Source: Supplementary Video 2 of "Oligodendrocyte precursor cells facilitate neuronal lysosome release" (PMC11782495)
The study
The authors examine the spatial relationship between OPC processes and neuronal cell bodies in mouse and human brain tissue and in culture, and ask whether it depends on neuronal activity and matters to the neuron.

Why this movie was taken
Live confocal imaging of a co-culture of primary mouse cortical neurons and OPCs. Neurons (white) carry AAV-delivered hM3D(Gq)-mCherry, a receptor that activates them when clozapine-N-oxide (CNO) is given; virus was added at 7 days in vitro. OPCs (magenta), labelled with CellTrace FarRed, were added at day 12 and imaged at day 14. Video 1 is described as before and this one as after stimulation (40 µM CNO). Single panel, 3D-rendered view. Scale bar 3 µm. The printed clock runs 0:00:00 to 2:03:38, about 30 s per frame. The text states one hour of baseline and one hour after CNO, so it is unsure whether this file includes baseline; no CNO time is known to be marked.

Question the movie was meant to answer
How do OPC processes behave relative to neuronal somata when the neurons are chemogenetically stimulated?

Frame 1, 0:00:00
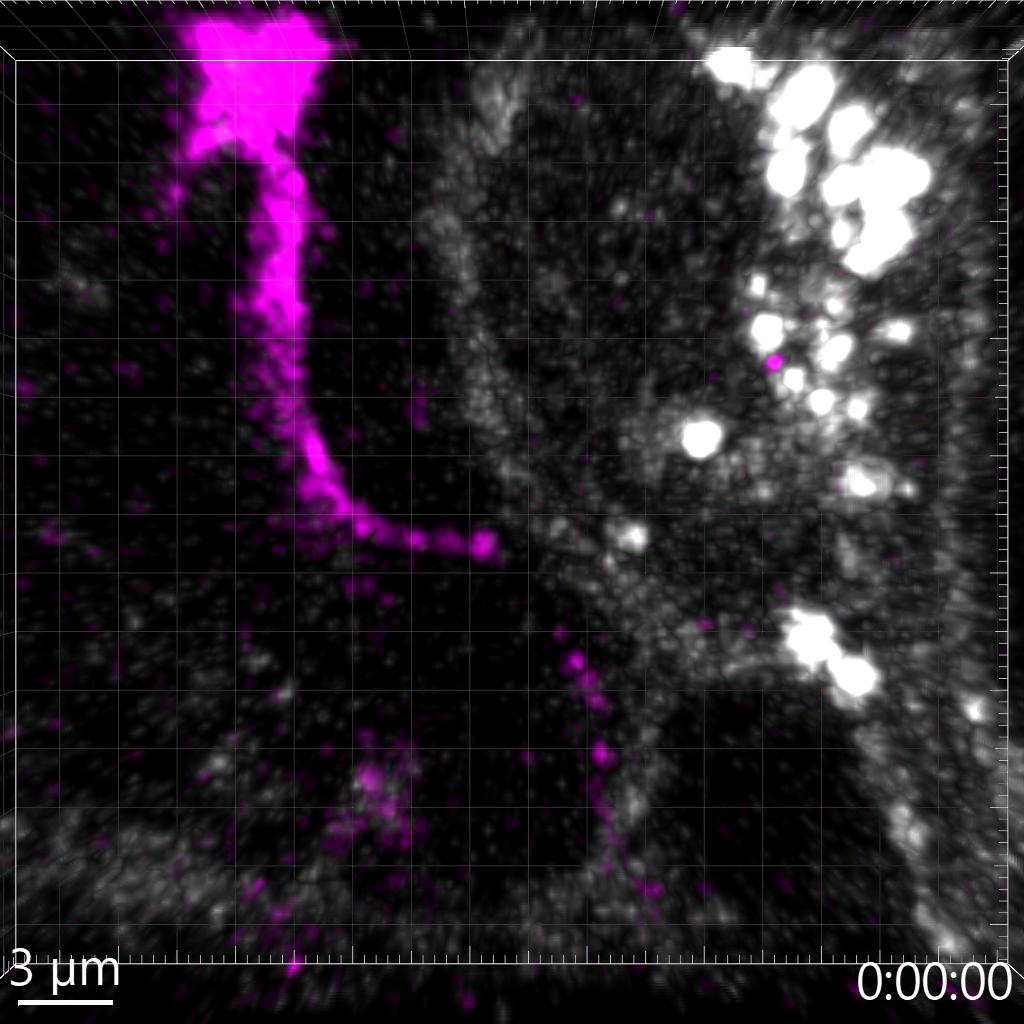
A neuron and an oligodendrocyte precursor cell (OPC) share this culture, and the question is whether the neuron's activity changes how the OPC touches its cell body. OPCs elsewhere extend and retract processes, and they carry receptors for neuronal signals such as glutamate (PMC11385347). The neuron expresses hM3D(Gq)-mCherry; in other neurons CNO acting on this receptor mobilises calcium and raises firing (PMC6860986). Video 1, the unstimulated baseline, shows this same pair, so CNO was probably already given when this movie starts. No mark confirms it, and nothing here reports firing.

The OPC has lost part of a link it had at baseline. There, a fine thread ran from the process tip past the soma edge and along the emerging neurite, breaking and re-forming within minutes, and it was present in the last baseline frame. Now the thick main process still runs alongside the neuron a few micrometres away, but its beaded tip ends a micrometre or so short of the soma. Faint CellTrace spots along the neurite are probably the far part of that same process, with the segment between undetectable.

The receptor weakly outlines the soma, as expected for a membrane protein, while a dim interior probably includes the nucleus. The very bright mCherry clusters on one side are probably endosomes or lysosomes holding internalised receptor, since mCherry keeps glowing in lysosomes (PMC3931630); they are not a readout of firing. A lone CellTrace spot among them could be OPC material above, below or inside the neuron.

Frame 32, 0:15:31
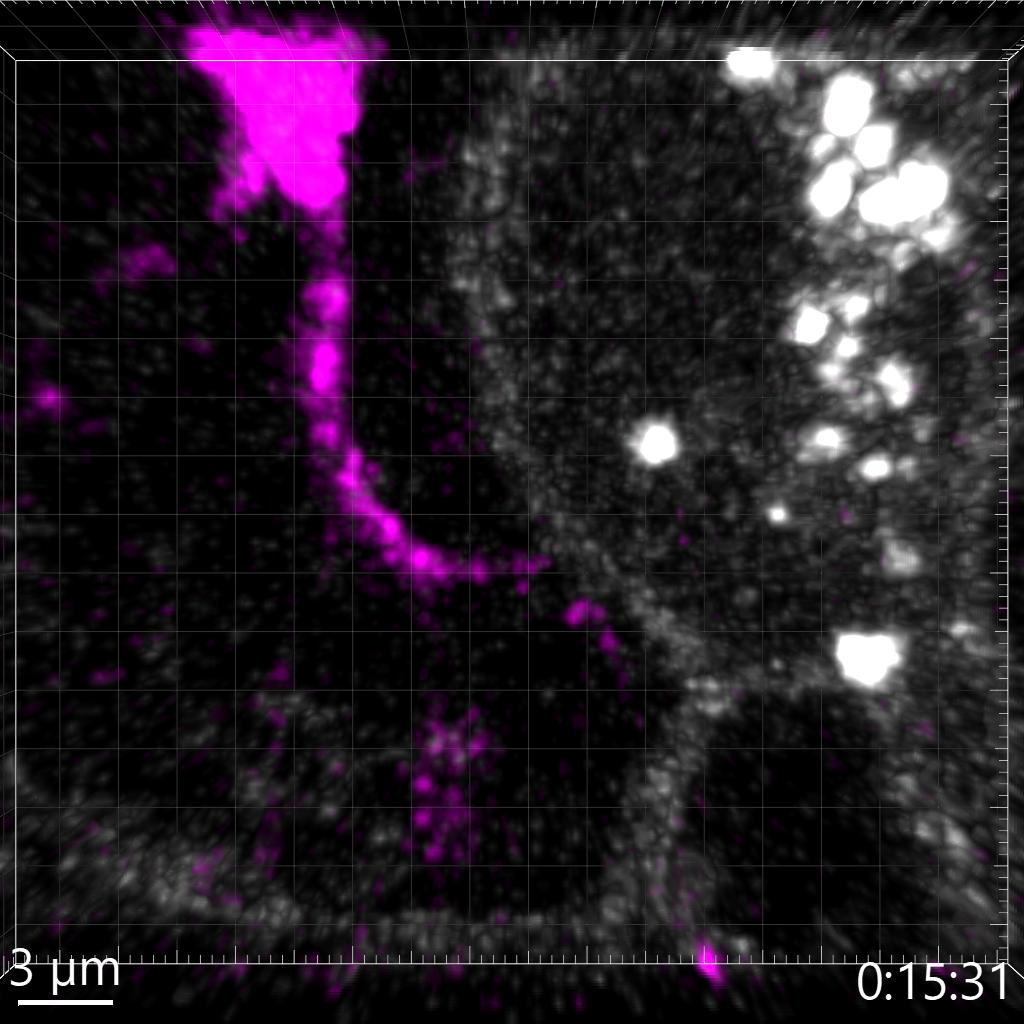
The OPC is probing the soma rather than growing steadily onto it. Its tip drew back over the first five minutes, reached the soma edge as a thin thread by about 10:30, shortened again, and now ends at the edge once more. Such reversals within minutes fit actin-driven extension and withdrawal. Contact is within the resolution limit, so touching is likely but unproven. The shaft has become thinner and more beaded, perhaps as cytoplasm redistributes, though bleaching or a change in depth could contribute. Both cells drift together by about a micrometre, and the shaft closes on the soma by only about half a micrometre beyond that. It had already closed about 2 µm during the baseline recording, so this slow approach did not need CNO.

The short strand by the emerging neurite persists where the process ran at baseline, supporting a far part of this process. The lone CellTrace spot vanished within a minute, so it is weak evidence for OPC material.

One large mCherry punctum wanders through the soma, as a trafficked endosome or lysosome would. The baseline showed similar making and breaking of the thread, so this probing is no sign of stimulation by itself.

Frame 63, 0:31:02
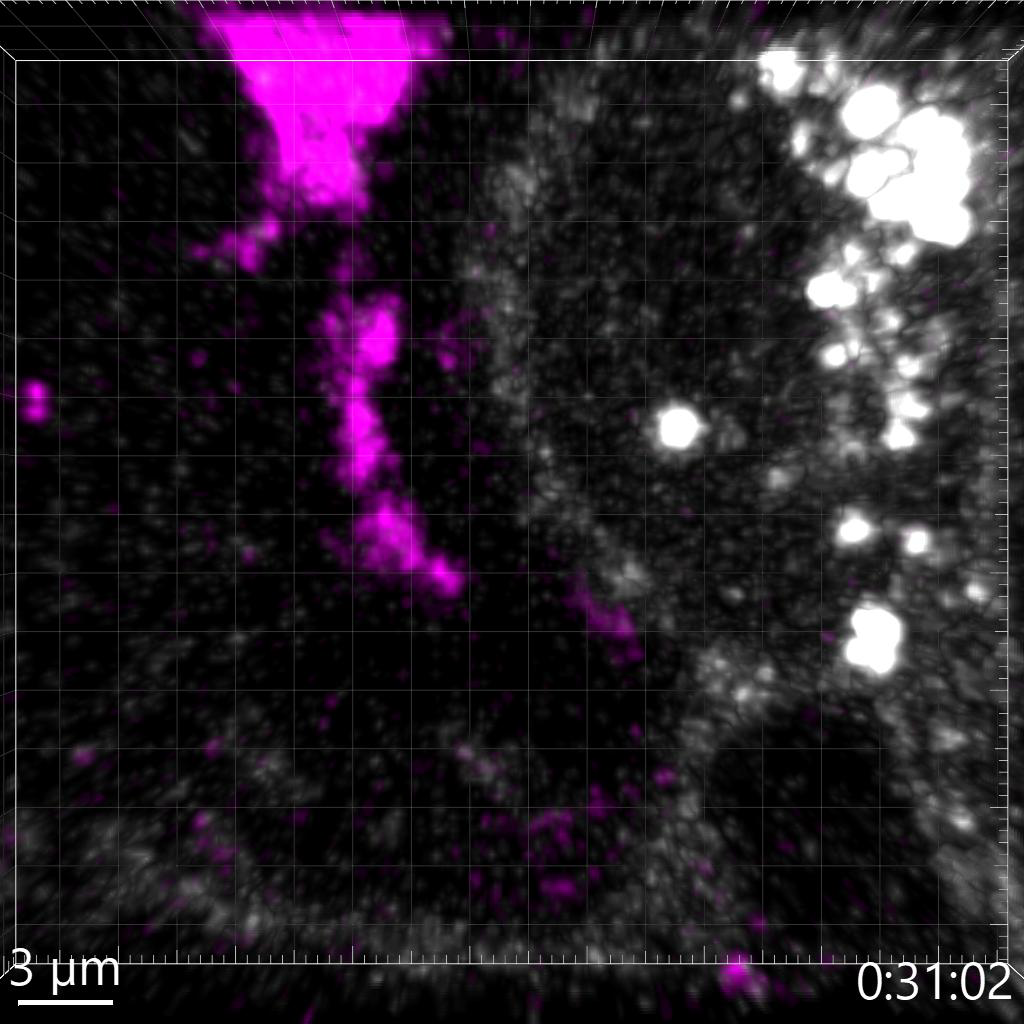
The OPC has given up the contact at its tip and is now trying the soma from a second site. The thread at the soma edge broke up within about five minutes. The remaining tip ends at the shaft's bend, a few micrometres short of the neuron, and has not re-extended. Around 23 minutes, the upper shaft put out a faint side branch angled toward the soma. It later appears as patches, some near the soma edge at about 28 minutes, so contact is possible but brief at best. Local actin assembly probably drives such sprouts.

The shaft has turned lumpy and its neck is barely visible in single frames, although averaging them shows a continuous thin neck. Cytoplasm is probably pooling in swellings while the neck stays intact. The short strand by the neurite keeps its place against the soma as the tip withdraws, so it may be anchored there, as the end of the process still linked by a thread too thin to detect.

The large mCherry punctum now mostly moves with the soma. The soma edge facing the upper shaft has drawn back by about a micrometre, which could be a change of shape or a small rotation. No net gain in process coverage is evident, even though CNO was probably already present.

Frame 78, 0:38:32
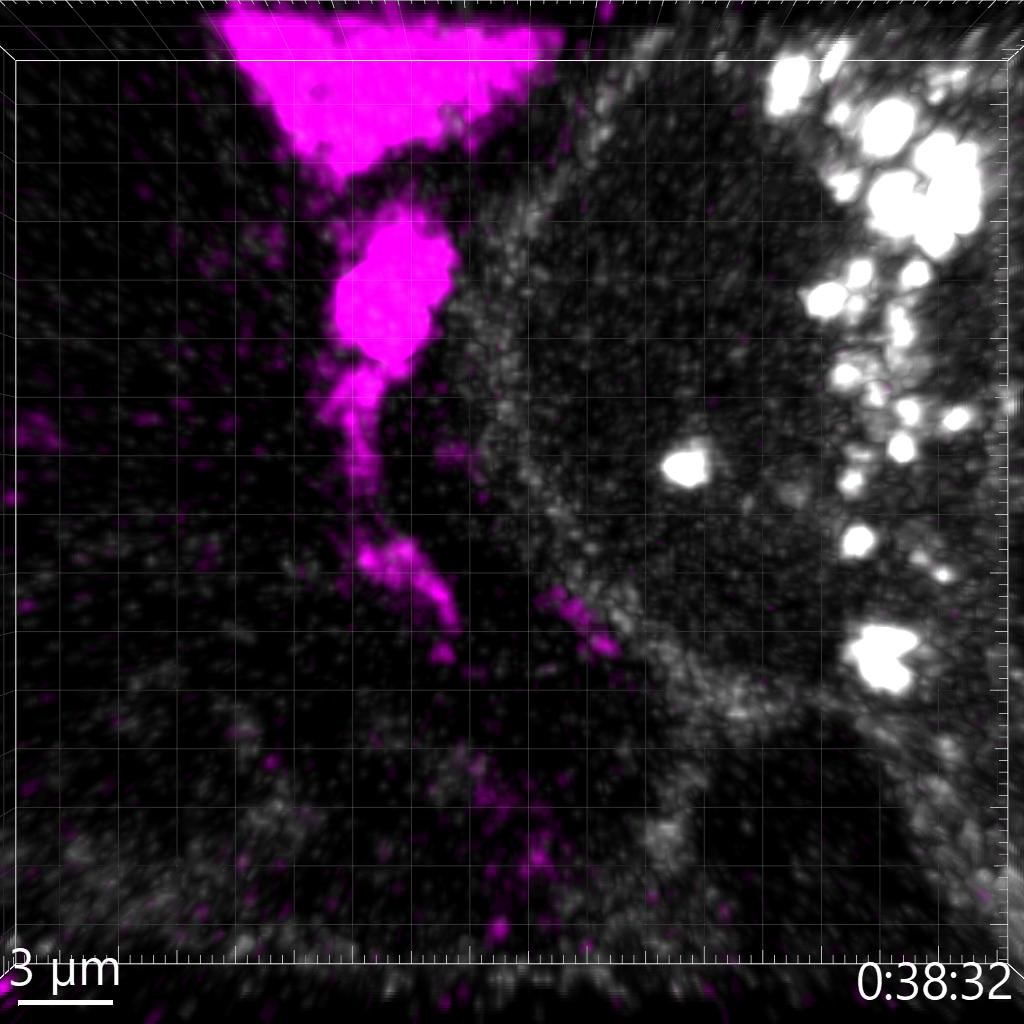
The OPC's own process changes little, but a separate CellTrace-filled body is passing over it. The body, about 4 to 5 µm wide, came into view at 36:32 several micrometres away on the far side of the OPC's base and lay against the base at 37:02. It was hard to separate from the cell at 37:32, showed as a small lump below the base at 38:02, and by 38:32 covers the upper shaft. It therefore came from outside the visible cell rather than swelling out of the neck. It is probably a loose cell fragment or debris from another labelled cell, though a motile fragment of an OPC is possible. Its near side comes within about a micrometre of the soma edge, but this is not OPC process recruitment.

The OPC itself does two smaller things. From about 35 minutes, the upper end of the shaft hooks toward the soma, and the base spreads a lip toward the neuron. Both could be local actin-driven protrusion.

The far tip lengthened slightly, but along the soma rather than onto it, while a small branch on the base's far side was lost. The strand by the neurite stays put, supporting anchorage. The soma edge facing the OPC has drawn back by about another micrometre, with a clear gap to the cell, so visible contact did not push it.

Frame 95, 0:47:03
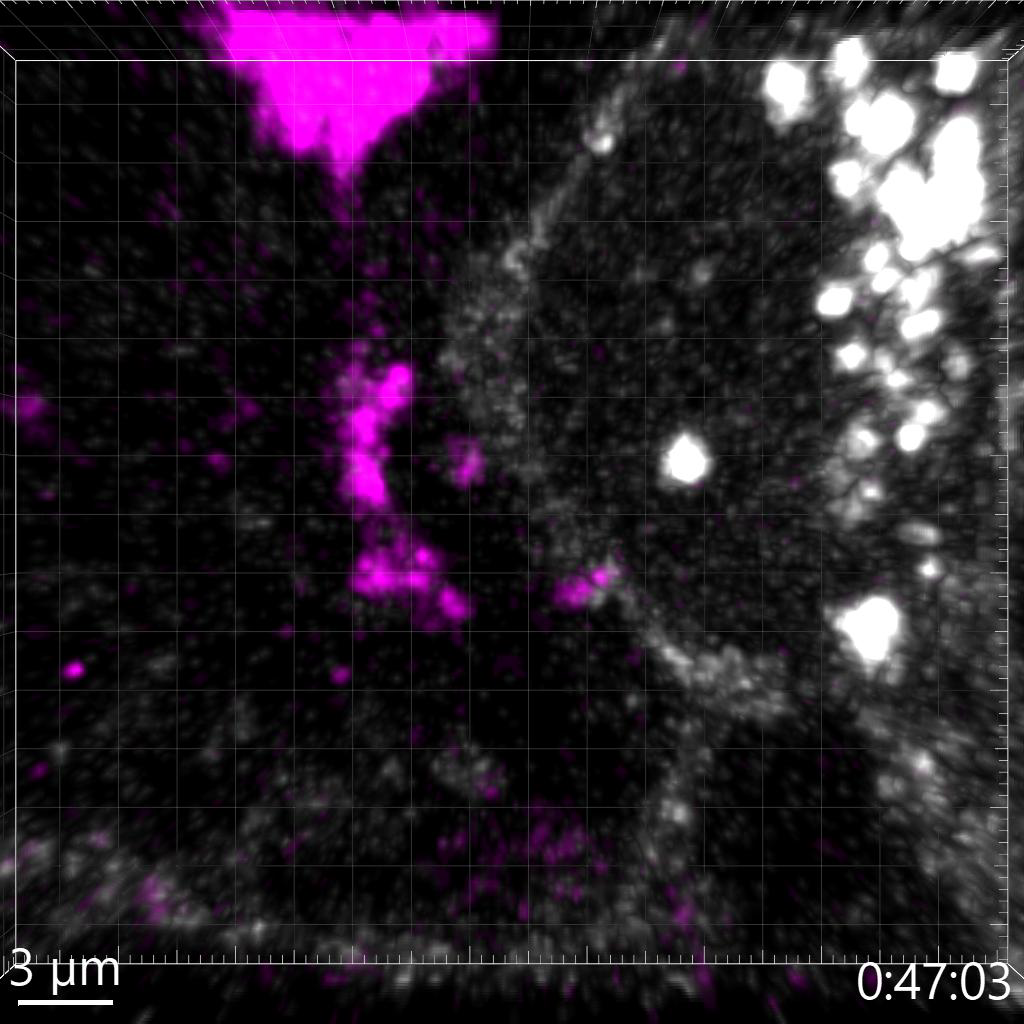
The stray CellTrace body drifts on across the neuron's edge and leaves, while the OPC keeps its process much as before. At 39:03 only a dim remnant lay over the upper shaft. At 40:02 a diffuse patch crossed the lower shaft to the soma edge, by 40:33 two bright lumps lay at the emerging neurite, and at 41:03 one had passed beyond it. It was nearly out of view by 41:33. A step of about 10 µm in 30 seconds is too fast for cytoplasm flow or a growing lamella, and it passed over neuron and OPC alike. It was most likely floating debris or a loose cell fragment, so the bridge at 40:02 was not a contact made by this OPC.

The OPC's base has drawn its neuron-facing side back by a micrometre or two, while a faint thread now joins it to the shaft, supporting one continuous process. What lasts is small: the stubby spur on the shaft pointing toward the soma, and a faint patch near the soma edge that lingers for minutes. The strand by the neurite has shortened and tilted, but stays at the soma edge as the neuron shifts slightly, supporting anchorage.

The neuron's once rounded edge facing the OPC is becoming a straight, oblique face, with the OPC still about 4 µm away. Reshaping of the soma, rotation or a depth change could explain this. The OPC gains no process coverage, although CNO was probably already present.

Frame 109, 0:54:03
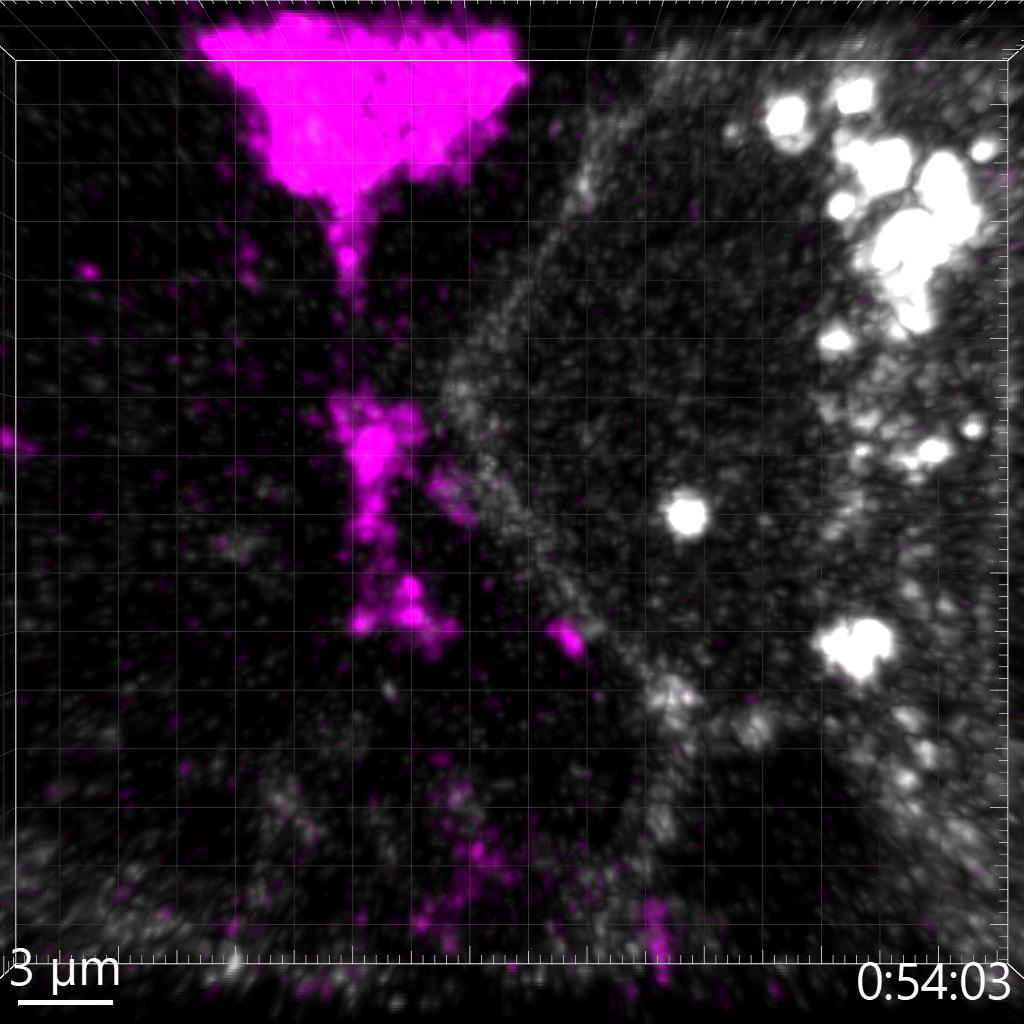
The OPC is now bringing its thick base toward the neuron while its thin processes only hold small footholds. Over these seven minutes the base's visible area grows by about half, from roughly 30 to 46 µm². Its neuron-facing flank advances 2 to 3 µm, narrowing the gap from about 4 or 5 µm to just over 2 µm, while the soma edge there hardly moves. The OPC therefore does the closing, by spreading or by its bulk entering the imaged depth.

The spur on the shaft stays angled toward the neuron for about six minutes, then becomes blunter by 54:03. The faint patch between it and the soma dims and returns, ending very close to the neuron's edge. Its persistence makes a dim fine process more likely than passing debris, though no continuous link to the spur is visible.

The strand near the emerging neurite almost fades at 50:33, then returns as a compact spot just outside the soma edge, so anchorage is plausible but unproven. A thin CellTrace strand also persists farther along that neurite, where the process reached at baseline.

The base has grown a longer, brighter taper into the neck, consistent with cytoplasm re-entering the process. Small mCherry puncta come and go near the membrane, so some depth drift is likely. The base stayed small throughout the baseline recording, so its expansion is new, but one pair cannot show that CNO caused it.

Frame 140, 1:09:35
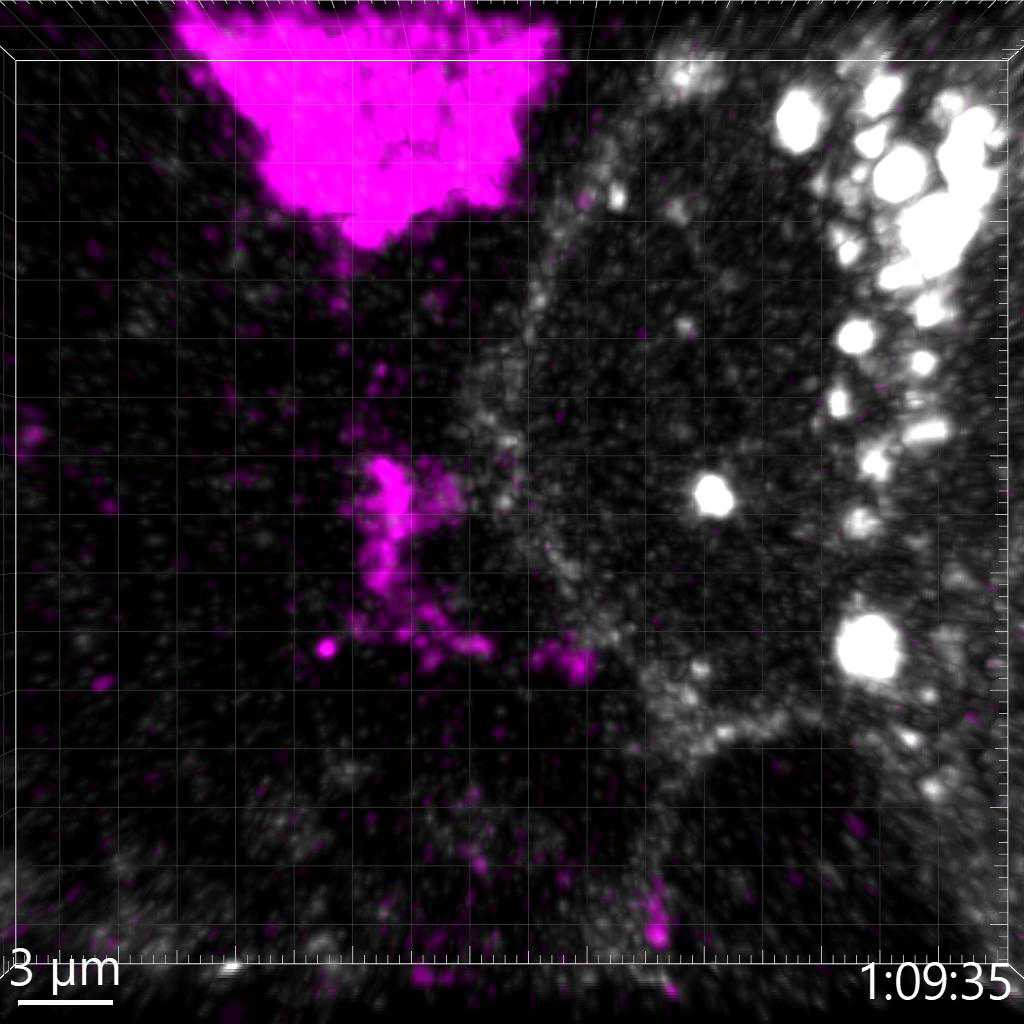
The OPC is bringing its thick base closer to the neuron while rebuilding thin links near the soma. The base's visible area rises from about 46 to 66 µm² as it advances by a micrometre or two, absorbing the taper at its tip. Its neuron-facing flank now lies within roughly 2 µm of the soma. The shaft does not thicken, so cytoplasm is probably filling the front of the base rather than flowing on through the faint neck; more of the cell entering the imaged depth could also enlarge it.

Farther out, the faint patch beside the soma breaks up and dims, but by 1:09:35 a stubby spur projects from the shaft there, which supports a dim side process. The shaft's foot also bends toward the strand at the soma edge, which almost fades at 1:02:05, then returns and lengthens. Their alignment follows the path of the baseline process, so one interrupted branch is more likely than a separate process.

A small mCherry punctum persists near the membrane from about 1:02, and more appear deeper in the soma; receptor trafficking or depth drift could explain both. The approach continues gradually, with no abrupt switch that would mark a response to a stimulus.

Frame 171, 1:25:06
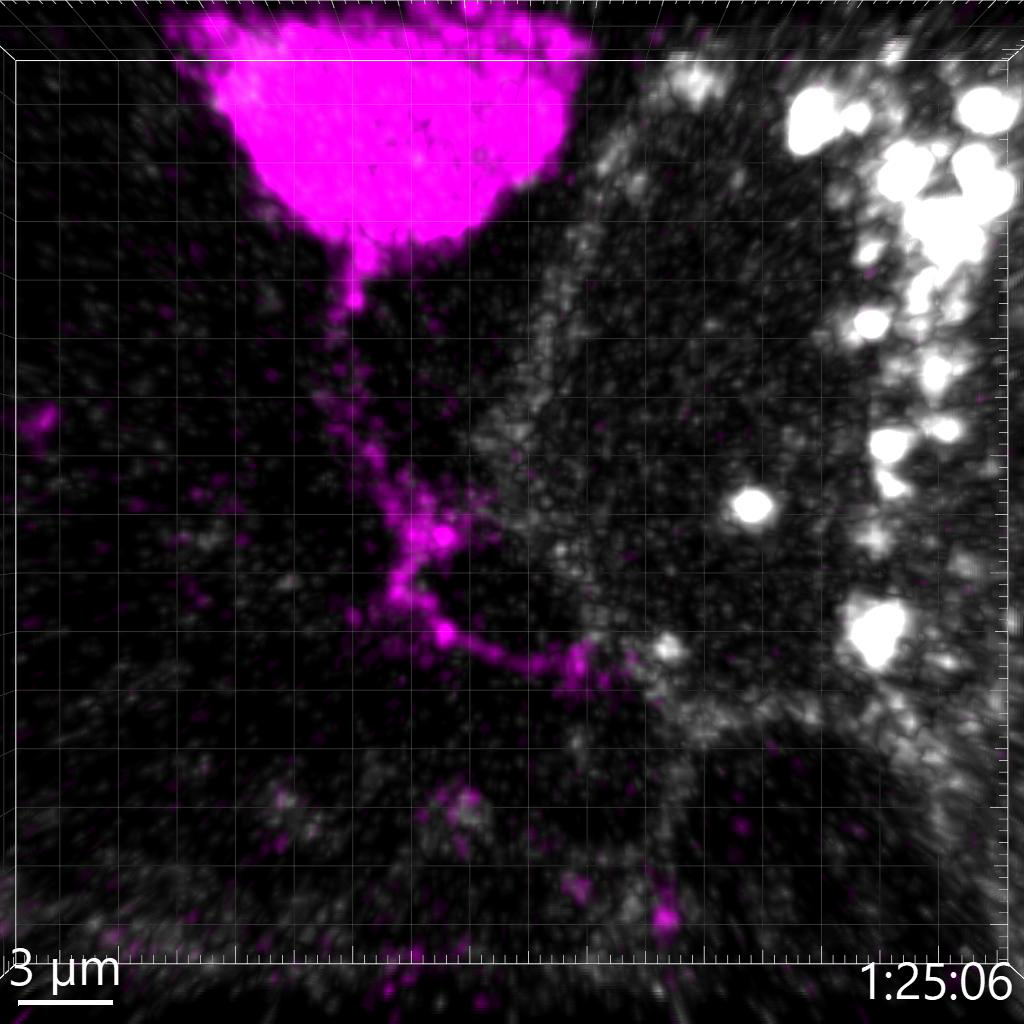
The OPC has rebuilt a continuous process from its base to the soma edge, supporting one interrupted branch rather than a separate strand. First, the piece at the soma slid toward the emerging neurite and its gap from the shaft stayed open past 1:19. A faint thread spanned the gap by 1:20, was bright a minute later, and remains at 1:25:06, though dimmer. Either the foot regrew by actin assembly, or cytoplasm refilled a thread too thin to detect. Refilling seems likelier, because a piece always lay at the far end and the baseline process blanked out and reappeared along much the same path.

The neck brightens last, while the base rounds up and tapers into it, consistent with CellTrace re-entering from the base. The base's neuron-facing flank has also crept to within about a micrometre of the soma. The blurring soma edge means a depth shift may add to this. The shaft's spur persists just short of the neuron.

A similar thread reached the soma at 10:30, and others did so before CNO in the baseline recording. Spontaneous probing therefore explains this link well, and the mCherry puncta cannot report firing.

